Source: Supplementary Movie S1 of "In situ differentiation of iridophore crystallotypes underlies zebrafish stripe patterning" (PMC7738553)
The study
The authors film and track iridophores, the light-reflecting pigment cells of zebrafish skin, while the adult pattern of dark stripes and light interstripes forms. Iridophores are densely packed in interstripes and loosely arranged, star-shaped in stripes. The authors ask how cells with these two arrangements come to be where they are.

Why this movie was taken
It is part of the time-lapse series on iridophore behaviour, and is a small region cropped from a larger view to show densely arranged cells, including the edge of the interstripe. The fish carry pnp4a:mem-Cherry, a membrane-targeted red fluorescent protein expressed in iridophores. It is shown in greyscale, apparently inverted so that signal is dark. Trunk tissue was imaged ex vivo on a spinning disk microscope; no treatment is mentioned. Single panel. The methods give one frame every 5 min for 15 h, which fits the 181 frames. Arrowheads mark cells chosen by the authors. Fish stage and scale are not given for this clip.

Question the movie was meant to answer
How do densely arranged iridophores, inside the interstripe and at its edge, behave over time in position, shape and number?

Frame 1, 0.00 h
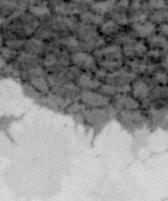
Iridophores in this patch of trunk skin form a closely fitted sheet, the interstripe, which stops abruptly against the neighbouring stripe territory. In zebrafish generally, these neural-crest-derived cells reflect light from stacks of guanine crystals. Packed iridophores make the pale interstripe together with yellow xanthophores, while loose, star-shaped ones lie among black melanophores in the stripes. Only iridophore membrane is labelled here, by pnp4a:mem-Cherry, so those partners are unseen. The experiment asks whether packed cells hold their places, change shape, divide, or leave the sheet to become loose ones.

At the start the sheet is continuous. Mem-Cherry outlines polygonal cells pressed together with no obvious gaps, and is strongest along shared borders and at spots where cells meet, probably because membranes overlap or fold there. Edge cells have neighbours on one side only; their free margins are scalloped and drawn into tapering points and fine processes reaching into the stripe, so they may be probing or anchoring to that territory. One isolated cell beyond the edge has branching arms, as expected of a loose iridophore. A second, much fainter armed cell lies close against the margin farther along, probably another loose iridophore that is weakly labelled or at a different depth. A single frame cannot tell whether the edge is advancing, retreating or stable, nor whether any cell is moving or dividing.

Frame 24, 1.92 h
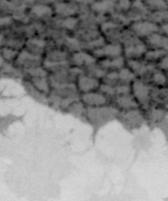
Packed iridophores hold their places over these two hours while remodelling the contacts between them. The same cells can be followed beside the same neighbours, and the interstripe edge neither advances nor retreats clearly. Patchy mem-Cherry along many borders becomes longer, more continuous seams, probably as overlapping membranes align or tighten, though a small focus shift could add to this. Inside the sheet, one large outline comes to read as two stacked compartments: a faint crosswise line is already there at 0.17 h and strengthens steadily to 1.92 h. The outline never rounds up and the line does not appear suddenly, so two overlapping neighbours whose contact is becoming clearer explain it better than a division.

Protrusions change much faster than cell bodies. Edge cells lose several short, fine processes, while the large tapering point persists and narrows. The isolated iridophore stays put, but its lower arm withdraws by about 0.7 h, and another arm touches the sheet through a fine thread until about 1.5 h, then lets go. This suggests local probing rather than migration; no packed cell visibly leaves the interstripe.

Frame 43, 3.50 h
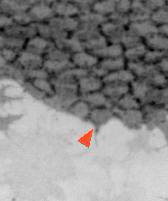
The edge iridophore marked by the authors withdraws much of its process from the stripe and draws itself into a more compact shape. Its long tapering point is still present at 2.67 h and thins from 3.00 h; by 3.50 h it is a short, knobbed stub with at most a faint thread beyond it. Over the same period its broad, wedge-shaped body narrows and rounds while staying in the sheet. Retraction with rounding suggests actomyosin contraction and loss of adhesion, perhaps ahead of division, but simple retraction of a probe would look similar. No new membrane yet crosses this cell, so a division is not shown. The edge neighbour beside it also becomes rounder and more sharply outlined.

Inside the interstripe, cells keep their places while seams continue to sharpen; one pair comes to lie as two clear crescents facing each other across a dense band, perhaps daughters of an earlier division or cells with overlapping membranes. The edge itself has not shifted, so shortening a long process does not by itself release a cell from the sheet.

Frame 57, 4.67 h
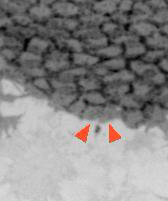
The marked edge iridophore has very probably divided, making the rounding and withdrawal seen earlier look like preparation for mitosis rather than simple retraction of a probe. By 3.92 h its body has drawn into a compact lens with stronger mem-Cherry around its rim, and a wedge of membrane dips in from the side facing the sheet. By 4.00–4.08 h a membrane line runs through it to the free margin, with a marked cell on each side. Without a nuclear marker, chromosome separation is inferred, but one cell becoming two within about 10 min fits cytokinesis.

The new border lies across the interstripe edge, so the daughters sit side by side along it. They then flatten and spread sideways by 4.67 h, while the neighbour on one side becomes narrower, probably squeezed. Both stay in the sheet: division adds a cell to the edge without sending one into the stripe. The shortened process outlasts the division: at 4.08 h a strand continues the line of the new border into the stripe, then thickens into a small body just outside the margin. It is probably the parent's old process kept as a retraction fibre; the authors' arrowheads obscure whether it is still attached. Packed cells deeper inside keep their places.

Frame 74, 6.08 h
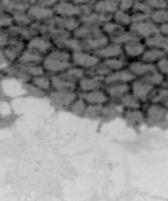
The two daughter iridophores settle in as ordinary edge members of the interstripe. They remain side by side with a clear border between them, and each becomes a compact, block-like cell of similar size. Neither enters the stripe nor is pushed deeper by 6.08 h, two hours after division, so the edge gains a cell without visibly advancing. A tiny membrane-free gap persists where one daughter meets its older neighbours, perhaps because contacts there have not fully closed.

The small body beyond the daughters is the knobbed tip of a process: once the arrowheads are gone, at 5.00 h, a stalk plainly joins it to the free margin at the daughters' shared border. Its place on the line of the parent's old process favours an inherited retraction fibre over a new probe.

The loose iridophore keeps its position but loses its ragged lower fringe while a thin arm links it toward the sheet. Deeper packed cells keep their neighbours as mem-Cherry outlines sharpen, which focus may exaggerate.

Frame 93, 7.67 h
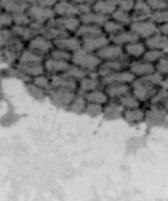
Packed iridophores keep their places and neighbours over this interval, with no convincing new division, while the edge cells tidy their free margins. The flattened edge cell nearest the compact loose iridophore draws in its thin sheet-like extension and rounds up by 7.17–7.67 h, and the edge cell beyond the daughters loses its downward point. Contraction with weakened attachment to the stripe could explain both, and the free margin has drawn back slightly overall since the start, although deeper cells have not moved. The daughters remain neighbours, and their knobbed process becomes a thinner, beaded thread with its tip slightly farther out, as expected of a stretched fibre beginning to break up.

Contacts across the stripe boundary are also remodelled. Fine strands linking the compact loose iridophore to the sheet are largely gone by 7.17 h, and its body is left with a sideways spike and, by 7.67 h, an upward arm. Near the other end of the edge, the faint loose iridophore present since the start draws in its spread arms and condenses into a smaller, angular body, joined to the sheet by a stubby process that appears from about 7.33 h. It has kept its place throughout, so it is not a packed cell leaving.

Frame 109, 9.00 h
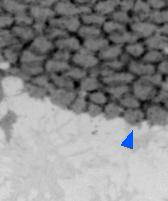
The faint loose iridophore beyond the edge very probably divides, out in the stripe and separate from the packed sheet. Its angular body rounds up by 7.83–7.92 h with strong mem-Cherry around the whole rim, as a contracting mitotic cortex would give. At 8.00 h a waist pinches it into two lobes, and by 8.17 h a paler line separates two bodies. Both then flatten and send out short arms again by 8.5 h, lying next to each other. Waist formation within 5 min and respreading of two bodies fit cytokinesis, though no nuclear label confirms it. So loose iridophores can add to their own number in place.

In the sheet, a second edge iridophore, the cell beside the first daughters that earlier lost its downward point, is now marked by the authors. It has a broad, compact body and only a ragged free margin. That resembles the first cell before it divided, but no new membrane crosses it. A deeper cell just above the daughters also becomes rounder, with thicker mem-Cherry around its rim from 8.58 h, perhaps through cortical contraction or tighter membrane overlap.

The daughters' thread breaks up, leaving small fragments, which supports a retraction fibre. The compact loose iridophore swaps its sideways spike for a downward arm without relocating. The interstripe edge stays put.

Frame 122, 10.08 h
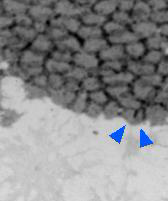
The second marked edge iridophore now very probably divides, so its compact shape at 9.00 h was likely preparation for mitosis. Mem-Cherry thickens around its rim from 9.50 h and the body tightens into a lens by 9.75 h, fitting cortical contraction during rounding. A small gap beside its neighbour becomes more obvious meanwhile, perhaps as their contact loosens. Membrane hooks into the cell at 9.92 h, and by 10.08 h a border reaches toward the free margin, with a marked cell on each side. As in the first division, the daughters lie side by side along the edge and neither enters the stripe. One looks narrower, but they have not yet spread, so unequal division cannot be concluded.

A packed cell just inside the edge, farther along, very probably divides first. It is one elongated outline until 9.25 h, is pinched from the inner side at 9.33 h, and by 9.50 h is two rounded cells with a border between them, lying along the parent's long axis. The authors do not mark it, but the sequence matches the edge divisions, so proliferation is not confined to the free margin.

The deeper cell with the thick rim becomes angular again without dividing, so that sign alone does not predict mitosis. The compact loose iridophore draws in its downward arm but stays put.

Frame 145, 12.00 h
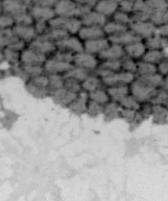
The second pair of edge daughter iridophores stays in the interstripe edge, but settles less tidily than the first. By 10.42–11.00 h the thick mem-Cherry rim around the narrower daughter thins as it comes into contact with its neighbours, fitting relaxation of the mitotic cortex. From about 10.6 h, barely half an hour after cytokinesis, the daughters' free margin grows a blunt point into the stripe, which is still there at 12.00 h. From 11.17 h a dark-rimmed compartment appears behind it and the adjacent large edge cell narrows. That cell did not round up first, so a deeper cell wedging in is somewhat likelier than a division, but the borders do not settle it. The point may be respreading after mitosis, a new probe or a response to crowding; its cell remains attached.

Deeper inside, an elongated packed iridophore very probably divides: it shortens and its rim darkens by 11.00–11.33 h, and at 11.67 h a border appears across it within 5 min. The two daughters lie along the parent's long axis and stay adjacent at 12.00 h. This second interior case makes division among fully surrounded cells hard to dismiss. The compact loose iridophore extends and withdraws an arm without relocating, and the interstripe boundary holds overall.

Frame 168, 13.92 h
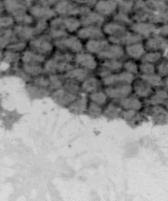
A large packed iridophore one or two cells inside the interstripe edge rounds up, possibly ahead of mitosis. It is broad and angular until 13.00 h, begins to shrink by 13.25 h, and becomes a smaller, rounder cell with a thick mem-Cherry rim by 13.58–13.92 h. Cortical contraction would produce this within about half an hour. No new border crosses it, and an earlier deep cell gained a similar rim without dividing, so a shift in overlap with its neighbours remains possible.

Beside it, two elongated iridophores stay stacked across a broad dense band, probably overlapping membrane, while the lower one widens. At the edge, the second daughter pair keeps its point until about 12.6 h, then draws it back toward a rounder margin by 13.00–13.25 h, so that point was a temporary protrusion, not the start of an exit. The compact loose iridophore likewise has a downward arm at 12.42 h and has withdrawn most of it by 13.00 h, without relocating. The two fainter bodies left by the loose cell's division remain beside each other beyond the edge. The interstripe boundary holds.

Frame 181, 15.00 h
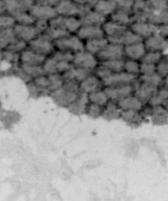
The rounded iridophore just inside the interstripe edge probably divides. At 14.08 h a dark wedge of membrane dips into it abruptly, like the wedges that began both marked divisions, and the thick mem-Cherry rim then breaks up. By 14.25 h a darker part lies on one side and a paler, spreading body on the other, and by 14.67–15.00 h a narrow compartment sits beside a broader, angular cell. The border is less clean than in the other divisions, so tilted, overlapping daughters fit best, and a shifting overlap with a neighbour is not excluded.

Elsewhere, packed cells keep their neighbours, including the stacked pair across its dense band. The compact loose iridophore blunts its sideways spike without relocating.

Over 15 h, then, no packed cell visibly leaves this sheet. Iridophores change shape and probe the stripe, while probable divisions at the edge and deeper inside add cells that stay beside their siblings, and one loose iridophore probably divides separately in the stripe. Other work describes dense iridophores at interstripe margins turning loose and spreading over the dark stripe [PMC4446668]; nothing of that kind is visible here. In this patch local proliferation outweighs migration, though 15 h is short compared with pattern formation.

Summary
Interstripe iridophores form a cohesive sheet whose cells keep their places while remodelling contacts, withdrawing processes and dividing. At 0 h the sheet is continuous, and edge cells send points and fine processes into the stripe. Mem-Cherry borders become longer and clearer, perhaps as contacts tighten, though focus may contribute. A marked edge cell withdraws most of its long process at 3.00–3.50 h, rounds up, and very probably divides by 4.08 h, keeping the rest as a thread that later fragments. A second edge cell rounds at 9.50–9.75 h and very probably divides by 10.08 h. Both pairs remain side by side in the edge at 15.00 h. Deeper inside, packed cells very probably divide at 9.33–9.50 h and 11.67 h, and probably at 14.08–14.25 h. A faint loose iridophore in the stripe rounds at 7.83–7.92 h and very probably divides at 8.00–8.17 h, while another remodels its arms without relocating. The sheet's margin does not advance, as expected if adhesion and local cues retain packed cells while division adds to them.

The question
The movie answers partly. Position is clear for the cells that can be followed: packed iridophores keep their places and neighbours, and none visibly leaves the sheet (compare 0, 7.67 and 15.00 h). Shape is also clear: edge cells extend and withdraw processes, and rounding precedes both marked divisions. Number rises locally through two edge divisions (3.92–4.08 and 9.92–10.08 h) and two or three interior ones (9.33–9.50, 11.67 and probably 14.08–14.25 h), whose daughters stay adjacent. Cells outside the sheet also multiply: one loose iridophore divides at about 8.0 h. Membrane label alone cannot confirm mitosis or give a full count. One small ex vivo patch over 15 h cannot exclude rare or later departures, or show where loose iridophores originate.

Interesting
First, both edge divisions and the two clear interior ones place daughters side by side, roughly parallel to the boundary. The interior cells were elongated that way, so cell shape or tissue tension may orient the spindle rather than the edge itself. In cultured cells the spindle turns toward cortex rich in retraction fibres [PMC4910015]; here the first new border runs in line with the old process, so that fibre was not the dominant cue. Few cases make a rule uncertain. Spindle labels across many divisions, with laser cuts to alter tension, would test this.

Second, cells are added while the margin draws back by about a third of a cell width, mostly before 9 h, although deeper cells do not drift. New cells may be accommodated by smaller areas, overlap or compression; the narrowed neighbour at 4.67 h fits, but my confidence is moderate to low. Three-dimensional segmentation could measure cell area and overlap, and blocking division could show whether crowding falls.

Third, the edge loses most long processes and is smoother by 15.00 h. Signals from the stripe may be changing, or the edge may be responding to explant culture. The loss is fairly clear, its cause unknown. Imaging intact fish, labelling melanophores and xanthophores, and ablating stripe cells nearby could separate these possibilities.

